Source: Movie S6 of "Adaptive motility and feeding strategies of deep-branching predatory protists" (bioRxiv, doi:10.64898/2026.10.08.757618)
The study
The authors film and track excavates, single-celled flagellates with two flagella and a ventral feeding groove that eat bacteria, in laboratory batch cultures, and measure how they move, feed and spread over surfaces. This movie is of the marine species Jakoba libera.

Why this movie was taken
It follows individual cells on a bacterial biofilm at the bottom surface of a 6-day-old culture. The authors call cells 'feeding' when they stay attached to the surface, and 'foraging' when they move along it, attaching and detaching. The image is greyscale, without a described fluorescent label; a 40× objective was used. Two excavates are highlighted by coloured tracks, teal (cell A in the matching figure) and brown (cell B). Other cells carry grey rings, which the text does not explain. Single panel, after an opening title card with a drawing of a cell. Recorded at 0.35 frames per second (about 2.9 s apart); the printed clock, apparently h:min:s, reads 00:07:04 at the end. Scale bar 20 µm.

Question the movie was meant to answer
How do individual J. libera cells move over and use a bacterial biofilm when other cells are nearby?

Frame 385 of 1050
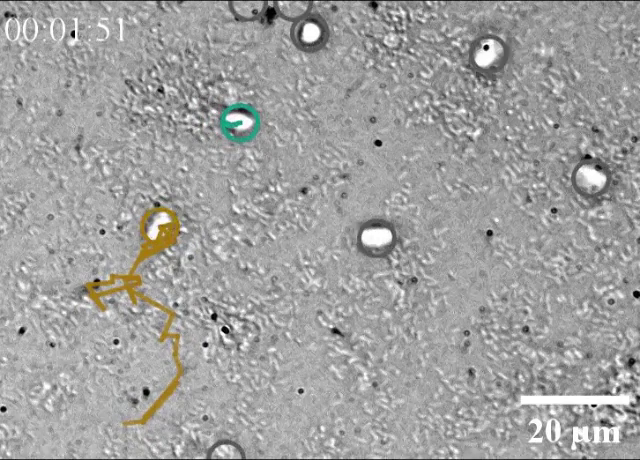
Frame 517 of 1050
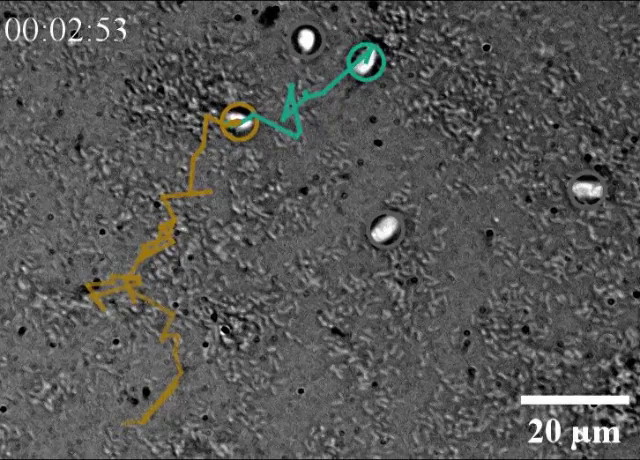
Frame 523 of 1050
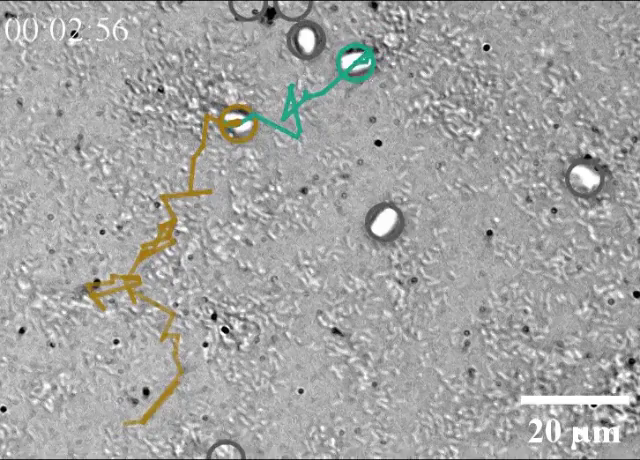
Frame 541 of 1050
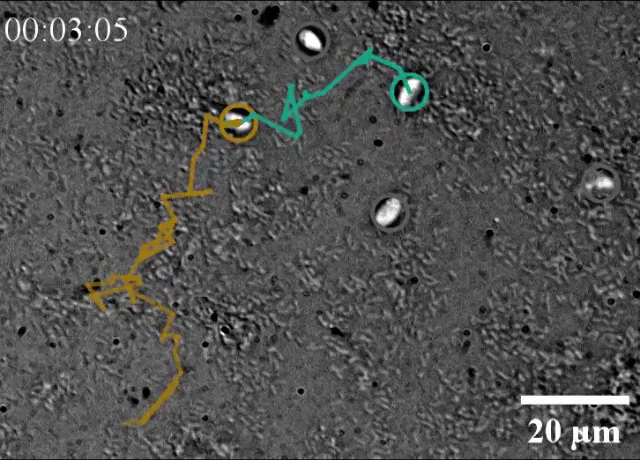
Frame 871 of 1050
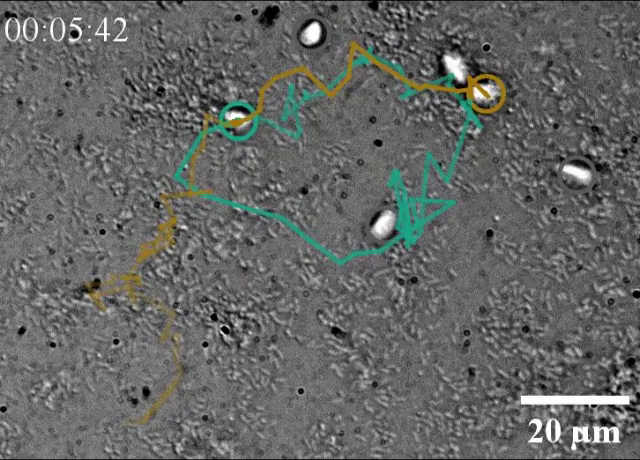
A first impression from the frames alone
Two cells share the way in and the way out, so the contested site looks like a node on a common circuit. Seen: after being displaced, B leaves along much of A's earlier exit track, including a corner near the upper resident that falls within a few micrometres of A's. A's return meets the corridor B used to enter, more than 10 µm from the site, before turning to the clump side. The notes record the exit overlap and the common arrival side, but not that together they form a shared circuit. Inference: biofilm ridges or bare lanes may channel the cells, a cell may leave a chemical or physical trail, or each occupant may be pushed out the same way. Chance in a small field is a real alternative. If guidance is real, the return of A and the repeat takeover would need neither memory nor a specially good food spot.

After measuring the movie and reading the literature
Three flagellates take similar routes between bacterial patches
In one movie, three of four tracked Jakoba libera cells crawled one after another along much the same 40-50 µm route between two dense patches of bacteria, but tests step by step found no sign that they followed each other's paths or the film itself, so a shared destination plus chance may be enough.

The test that a guided-route claim most needs came out against it. Across 171 steps of three cells, J. libera did not prefer denser film, film edges or places that other cells had already crossed. A planted trail effect was recovered by the same method, so a strong trail would have shown; a weak one would not. Bare-surface and washed-film tests cannot be run from these movies.

What is seen is narrower than a circuit. B replaces A at the edge of a bacterial clump, A later replaces B, and two separate bodies stay visible throughout. B then stays on average 1.5 µm from A's earlier exit until A's route turns south; over B's whole exit the mean is 4.3 µm. A's return joins B's old entry only for the last 15 µm. No cell of the four tracked went round twice.

The first reader's list of causes gains a useful case. A third cell came close to A, was not seen to displace it, and later took a similar lane. So 3 of 4 tracked cells used the lane but only 2 had been evicted: a common push cannot be the whole reason. Push may set the first few micrometres, though even there the headings differ by 60° at 10 µm. All four tracked cells paused at the dense patch at the far end.

Is it chance? Rotated tracks (p=0.004), random walks (0 of 5000 as long) and pooled overlap (p=0.005 and 0.0125) say no. The fairer test, shuffling steps between fixed ends, gives only 0.024-0.05 for whole segments chosen by eye. The third cell is not unusual against simple walks (p=0.20), and its match to A is looser when counted from A's side. Most of the likeness may be a shared destination.

I put travel between fixed patches at 45% and chance plus a shared destination at 35%; the two differ little here. The film is stable and the lane denser than the bare middle, but causation is inferred. That A's return needs neither memory nor a good spot is untested.

The preprint plots both tracks in Fig. S8 and describes swaps, return and hotspots, but in the passages read not a shared route. Its Fig. 4e-f tracks also mass in bands and rings. Movie S2 shows a shared stopping place, not a shared path. The authors' tracks over density maps, with end-fixed shuffles, would settle it.

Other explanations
1. Chance plus a shared destination in a field of 118 x 85 µm. About 35%. For: no step bias to film, edges or earlier paths; end-fixed p only 0.024-0.05 with segments picked by eye; C p=0.20 against simple walks. Against: rotation p=0.004, 0 of 5000 walks as long, pooled overlap p=0.005 and 0.0125.

2. Common push at eviction. About 8% for the far lane, plausible for the first few µm. For: in 2 of 2 evictions the newcomer came from the west and the occupant left east. Against: headings 60° apart at 10 µm; C was not evicted; an imposed ENE start does not reproduce the overlap.

3. Trail left by earlier cells. About 7%. For: C, A and B pass in turn in the same direction. Against: steps do not favour places within 3 µm of other cells' past tracks (0.01±0.32; 31 of 171 steps, 30.7 expected), no more than future tracks (0.16±0.28), which no trail could mark. A planted effect of 1.5 was recovered as 1.27±0.37, so a strong trail would have been seen; a weak one, or one acting at 5 µm (0.35±0.41), is not excluded. No trail is visible in the averaged film.

4. Label swap, drift or flow. Under 5%. Separate bodies, stable film, A still at the site while B moved east.

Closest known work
Nearest: the source preprint (opened): same film, swap, A's return, hopping between hotspots and competition. New here: 3 of 4 tracked cells, one of them never evicted, took a similar route, and no step-level guidance was detected.
PMC5253354 (opened in passages): bacteria follow furrows, with cited trail-following on polysaccharide. Same idea of path reuse; different organism and a demonstrated physical cue.
PMC12423646 (opened in passages): review of flagellate foraging; passages read do not treat surface routes.
PMC9091308 (abstract opening only): tumour-cell trails, distant.
The ten literature searches found no paper on path sharing in bacterivorous flagellates. Fenchel 1982 is cited by the source; not read.

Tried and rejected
Closed circuit: 0 of 4 cells complete it twice. Label swap: not seen. Edge-following, density choice: no step bias. Trail-following: no step bias, with a working planted control. Common push: fails for C and for headings. First automatic tracking of Movie S2 failed on bacterial noise and was redone. C and D are nearest-neighbour links checked by eye in selected frames; D may jump between neighbours after f925, so the pooled test was repeated with D cut there (first version p=0.0275 and 0.01). Simple walks under-represent long straight runs, so the end-fixed shuffle is the fairer test.

